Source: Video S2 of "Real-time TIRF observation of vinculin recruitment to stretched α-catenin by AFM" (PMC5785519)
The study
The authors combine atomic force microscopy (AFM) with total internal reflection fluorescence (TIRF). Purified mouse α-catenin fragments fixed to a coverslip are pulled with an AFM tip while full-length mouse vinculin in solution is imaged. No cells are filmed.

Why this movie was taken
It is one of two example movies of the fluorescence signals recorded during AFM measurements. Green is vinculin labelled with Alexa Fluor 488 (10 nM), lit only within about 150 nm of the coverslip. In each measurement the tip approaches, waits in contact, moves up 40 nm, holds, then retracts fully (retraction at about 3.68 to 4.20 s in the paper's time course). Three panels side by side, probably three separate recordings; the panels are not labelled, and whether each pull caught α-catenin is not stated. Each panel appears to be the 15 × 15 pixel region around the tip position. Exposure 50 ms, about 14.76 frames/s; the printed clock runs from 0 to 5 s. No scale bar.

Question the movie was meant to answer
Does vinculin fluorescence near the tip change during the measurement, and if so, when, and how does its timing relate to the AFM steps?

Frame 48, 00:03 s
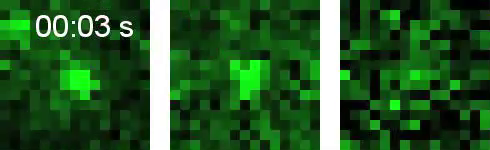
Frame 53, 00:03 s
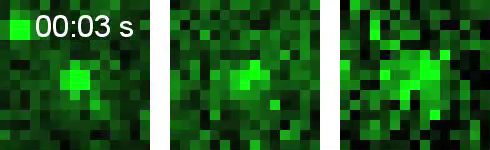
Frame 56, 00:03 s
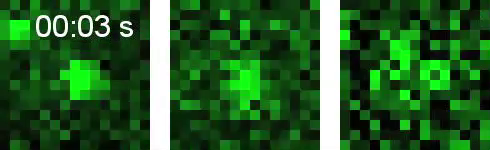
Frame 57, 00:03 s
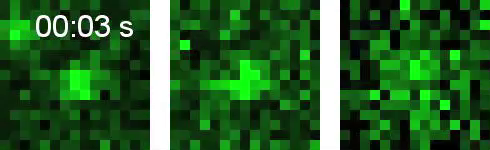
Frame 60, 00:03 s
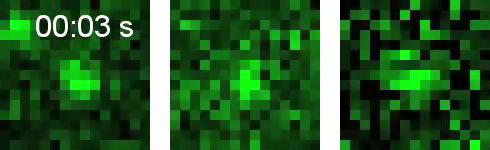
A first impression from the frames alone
A broad fluorescent patch collapses into a compact bright source across nominal retraction. Frames: the weak central source nearly fades at about 3.2 s. A patch then grows around it, breaks into pieces and haze, and by about 4.0 to 4.1 s a compact source at the same position is much brighter than before. One vinculin stopping at one site should not pass through a spread stage. Inference: a labelled vinculin aggregate may have settled and left dye behind, or several molecules may have gathered near the tip before some were retained. Alternatively, the moving tip or cantilever redistributed light from a source already there. Because the change spans the hold-to-retraction boundary, it might also mark capture on α-catenin while or just after it was stretched.

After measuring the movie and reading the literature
One wide vinculin patch before a sharp spot
In 1 of 6 recordings, extra vinculin light first appeared as a patch about twice the normal spot width for 0.4 seconds and then became a normal sharp spot; the end state fits ordinary sticking to the glass, and the cause of the wide stage could not be tested.

The tests that would settle the cause are unavailable: no force trace for this pull, no focus reference in the panel, no bare-tip or fixed-dye movie, no raw counts. What follows is one event in six recordings.

In the right-hand recording a weak compact source sits at the centre from the start. At frame 52, about 3.46 s, much more light arrives as a patch about twice normal width (sigma 2.2-2.6 against 1.2 pixels) and stays wide in all six frames to 57. By 3.86-4.07 s the light is compact again at the same place and two to three times brighter than at first. The wide interval is not noise. Measured from true onset, the other five recordings average 1.06-1.32 pixels; a single wide but noisy frame before two of those onsets means a very brief wide stage there cannot be ruled out.

Total light rises with the wide stage, about 0.2 s before nominal retraction, when the piezo is programmed to be still. Retraction therefore did not bring the light. The narrowing does fall within retraction, and with one event that coincidence cannot be judged.

The patch stays in place. Freely diffusing particles reproduced its width and stability in 0 of 150 runs, or 1 of 200 when made to start and end at the site; a stationary blur did so in 28 of 30. Rapid confined motion, defocus and a fixed cluster remain possible. One result goes against a simple second arrival: the earlier compact source seems absent during the patch, most clearly in frames 55-57, and returns afterwards. Defocus would explain this, but not by itself the four- to five-fold rise in light.

The paper prints this recording as Fig 3b, trace III, and classes such steps as non-specific binding to the coverslip, because they occur without alpha-catenin extension and on coverslips lacking alpha-catenin. The lasting compact source fits that class, not the alpha-catenin pulses that end as retraction starts. The patch is visible in the printed 3.5 s thumbnail, unmentioned; the plotted trace mainly registers the later step. The authors report vinculin oligomers, so a loosely held oligomer settling on glass is reasonable but inferred.

The principle is known: fluorescent molecules look blurred while mobile and sharpen when bound, and two-stage landing is described for phage. What is left as new is a small detail of one published event. Raw frames of the paper's 29 step events, with width fits and a bare-tip control, would show whether it recurs.

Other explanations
1. Focus, tip or optical effect on light already there or arriving then, about 28%. For: loss of the earlier compact source during the patch and its return; AFM tip luminescence and tip-distance-dependent emission with gold tips are documented. Against: the piezo is programmed constant at onset (Fig 1b; mean tip gap near 15 nm through the hold, Sup. Fig. 2); total light rises about 4-5 fold; 0 of 5 other recordings show a sustained patch. Not directly testable.
2. Several molecules around the tip, some lost and some kept, about 15%. For: flux dip at 58-60. Against: one stationary smooth profile fits, and the earlier compact core should then have persisted.
3. Capture on alpha-catenin during or just after stretching, about 5%. For: narrowing falls inside retraction. Against: light arrives before retraction and survives it; the paper's pulses end at the start of retraction; steps occur without alpha-catenin. Whether this pull caught alpha-catenin is not stated.
4. Noise or display scaling, under 2%. Against: permutation, and the patch is visible in the printed Fig 3b (III) thumbnail.

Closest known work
Nearest: PMC5785519 (source, opened): same event, printed, plotted and classed as non-specific attachment. Left as new: only the width measurement, its stationarity, and that light arrives about 0.4 s before the plotted step.
PMC6895709 (opened): moving single molecules look blurred and become more localised when bound to a larger partner; same principle, no AFM or surface landing.
PMC9569847 (passages read): T7 phage reversibly explores a surface, then anchors; two-stage landing, but with travel, which is not seen here.
PMC7184616 (passages read): AFM tip luminescence in confocal; rival light source.
PMC3190634 (passages read): quantum-dot emission depends on tip distance in AFM-TIRF with gold tip; no spatial spreading in passages read.
PMC4843013 (passages read): same group's force spectroscopy; excludes aggregated molecules from force curves.

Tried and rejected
Duplicate frames: none. Simple free wandering: 0 of 150 runs, and 1 of 200 when start and end are fixed at the site. Halo over an unchanged compact source: 11.8 log units worse over six frames, 3.2 for 52-54 alone and 10.0 for 55-57, assuming a Gaussian patch. Fragmentation: no excess residual. Retraction as trigger of the light's arrival: patch precedes it; retraction as trigger of the narrowing is not excluded. Position near the tip as evidence: not used, since all six spots lie within about 0.8 px of panel centre and crops may be centred on events. Frame 26 flash (z 14.7): bright mobile material or other transient, link to the patch unproven. A check returned no output and was replaced by; the late onset windows of a check were corrected in a check.

